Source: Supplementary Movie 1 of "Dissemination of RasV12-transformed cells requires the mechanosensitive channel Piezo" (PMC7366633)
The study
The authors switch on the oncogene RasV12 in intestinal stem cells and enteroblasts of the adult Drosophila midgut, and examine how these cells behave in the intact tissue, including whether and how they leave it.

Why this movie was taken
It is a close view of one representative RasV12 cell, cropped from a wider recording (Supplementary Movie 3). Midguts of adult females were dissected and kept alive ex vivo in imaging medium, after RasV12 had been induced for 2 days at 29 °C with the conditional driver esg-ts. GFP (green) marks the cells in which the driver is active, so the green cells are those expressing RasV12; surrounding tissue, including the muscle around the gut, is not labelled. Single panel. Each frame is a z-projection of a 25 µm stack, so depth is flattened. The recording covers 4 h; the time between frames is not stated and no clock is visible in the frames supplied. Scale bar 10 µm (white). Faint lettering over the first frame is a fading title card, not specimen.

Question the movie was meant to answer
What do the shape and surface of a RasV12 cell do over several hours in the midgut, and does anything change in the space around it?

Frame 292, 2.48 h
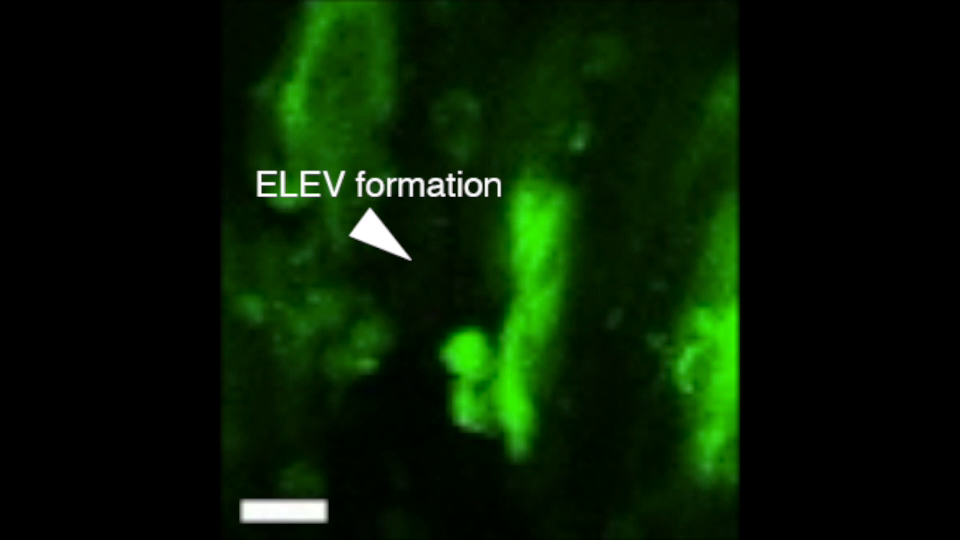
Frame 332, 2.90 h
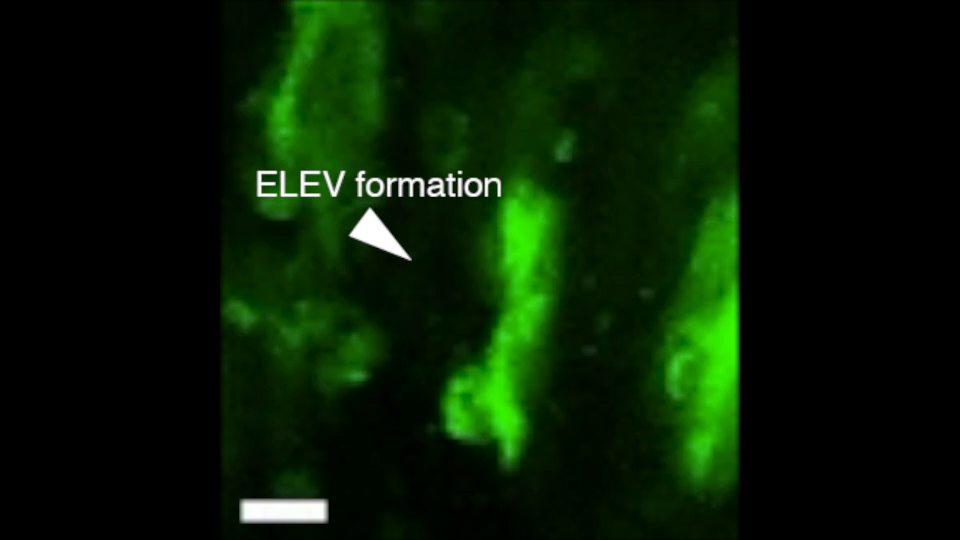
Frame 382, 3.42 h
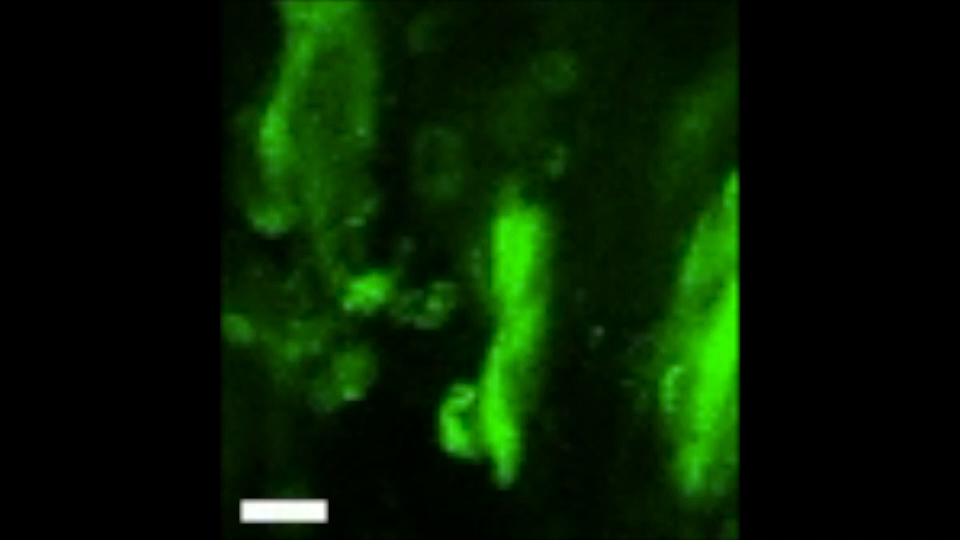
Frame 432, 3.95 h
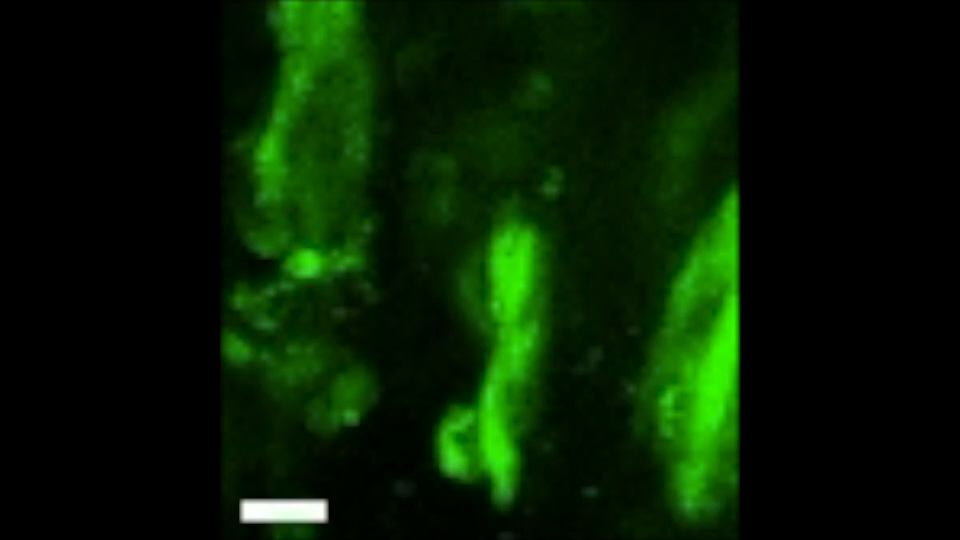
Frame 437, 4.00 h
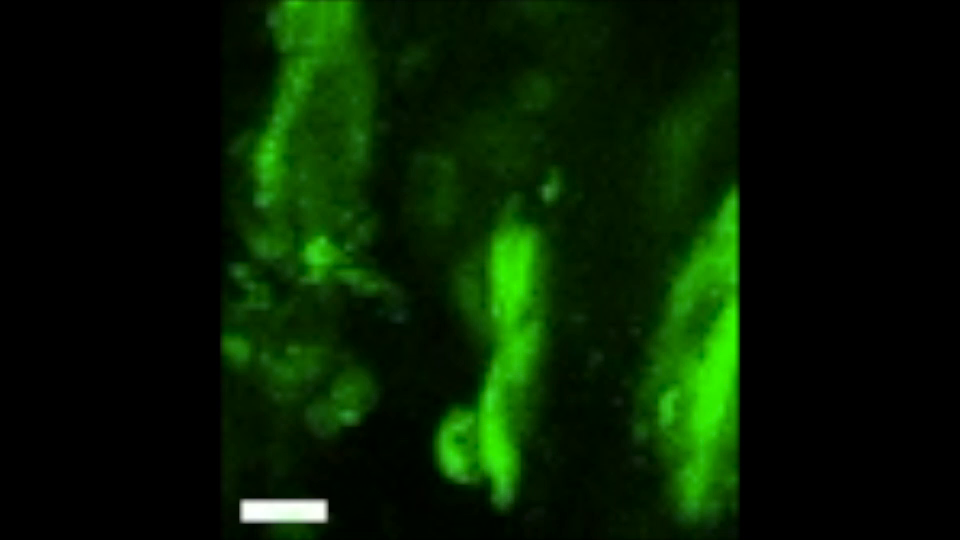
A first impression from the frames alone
The shed GFP-rich fragment goes on changing shape after it leaves the parent. Seen: a bright piece about 5 µm wide separates from the lobe at about 3.2-3.3 h. It then passes through round, scattered, compact, two-lobed and beaded forms, reverses direction at least once, and stays GFP-positive to 4.00 h. Known: anucleate blebs and blebbisomes in other cells can keep a working actomyosin cortex after detachment. Inference: the piece may be an autonomous contractile cytoplast rather than a passive vesicle, which would make the shed product an active agent in the tissue. Flow, jostling and z-stack motion smear are live alternatives.

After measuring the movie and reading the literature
Shed tumour-cell fragment drifts and changes outline
In one movie, one 4-5 micrometre piece shed by a Ras-transformed fly gut cell keeps moving and changing outline for about 45 minutes, but with one image every three minutes this cannot be told apart from passive drifting and tumbling, so it does not show that the piece is active.

The tests that would decide whether this fragment is active (fast imaging, myosin inhibition, inert beads, actin, myosin or nuclear markers) cannot be run on these data. What follows concerns 1 fragment of 1 in the main movie.

A RasV12 intestinal progenitor carries a two-part side lobe. Its upper, GFP-rich globule repeatedly puts out and withdraws projections between about 1.4 and 2.4 h, drops from view around 2.8-3.1 h, reappears on the lobe at 3.17 h with faint satellites, and is separate by 3.28 h. The lobe loses signal and the space gains it, so the fragment is probably that globule, although detachment itself is not seen.

The first reader's description holds. Over 15 images the core moves a mean 3.7 µm per image, reverses several times, varies in aspect ratio from 1.14 to 2.37, scatters at frame 398 and is compact again at 413, with GFP retained to the end. Two fixed neighbours shift about 0.4 µm per image, ruling out stage drift. Core area is no more variable than theirs, so the shape claim rests on elongation, lobes and beads.

The step to an autonomous contractile cytoplast is untested. Each image is held five frames and the real interval is about three minutes. For a 4.5 µm sphere, diffusion alone predicts mean steps of 7.4 to 2.3 µm over a tenfold viscosity range, with orientation lost in roughly 0.6 to 6 minutes. The track fits diffusion at short lags, but its MSD flattens and then rises, so it is not a clean random walk. One GFP body outside the gut in Movie 3 moves 5.8 µm per image with aspect ratio 1.41±0.26. It is small, was tracked with gaps and may itself be an ELEV, so it is not an inert control. Beads turning in fluid, sampled slice by slice through 25 µm, could give round, two-lobed, beaded and smeared projections; this is inference. Large released spheres in Movie 6 stay mostly round.

Active blebbing is not excluded: the globule was dynamic while attached, and the changes between images may exceed rigid tumbling.

The source paper names such bodies ELEVs, compares them with large oncosomes and cytoplasts, and marks this very fragment in Fig. 4a at 3 h 5 min. I found no account of its behaviour after release. Motile, contractility-dependent blebbing vesicles are already known as blebbisomes, including in zebrafish (PMC11906356). If active, this would be one fly example of that kind. A seconds-scale movie with a myosin or actin reporter would settle it.

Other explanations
1. Live, contractile, blebbing cytoplast (blebbisome-like): about 20%. For: the globule put out and withdrew projections between images while attached (1.4-2.4 h); known in other cells (PMC11906356). Against: step size is within the Brownian range; no marker or fast imaging to test it.
2. Fragmenting or dying debris, a core with satellites breaking up: about 12%. For: satellites at 358-398 and a core with many beads at a second Movie 3 site. Against: the core is compact again at 413 and GFP is retained.
3. A phagocyte (hemocyte) carrying engulfed GFP: about 8%. For: bright core and puncta move together and end beside a neighbour. Against: the GFP budget points to the lobe. No blood-cell marker, so untested.
4. Stage drift, focus or repeated frames as sole cause: rejected; two neighbours move about 0.4 µm per image. Smear during the stack cannot be excluded and probably contributes to frame 398.

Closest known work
Nearest, opened: PMC11906356 (passages read): blebbisomes, large anucleate vesicles with contractility-dependent blebbing after release, motile independently of cells, also seen from melanoma cells in zebrafish. Same: large vesicle shed by transformed cells, changing outline. Differs: larger (about 10 µm mean), activity supported there, not fly gut. Left as new: only a description, in 1 fly-gut fragment, of motion and outline change after release, without evidence of activity.
PMC7366633 (source, opened): reports this fragment as a released ELEV; I found no analysis of its later behaviour.
PMC12540046, PMC4484459 and PMC13419584: not opened, abstracts only: blebbisome commentary; large oncosomes of 1-10 µm from shed blebs; motile anuclear neutrophil cytoplasts in lung (preprint).

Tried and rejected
Tracking the fragment in the coarser Movie 3 failed: the tracker locked onto a fixed neighbour, so those numbers are not used. Four of 15 positions of the free body were lost and left as gaps. Area CV was dropped as evidence of shape change because two dim static bodies match or exceed it. A pure random walk was tested and fits only at short lags. Steady directed motion was not found (mean turning cosine -0.10), but a weak drift is not excluded. Clean budding at 3.2-3.3 h was weakened, since the lobe loses signal already at 2.7-3.1 h. Change maps of Movies 2 and 7 are by eye, not counted. Rho-kinase, bead, marker and fast-stack tests are impossible with these data.

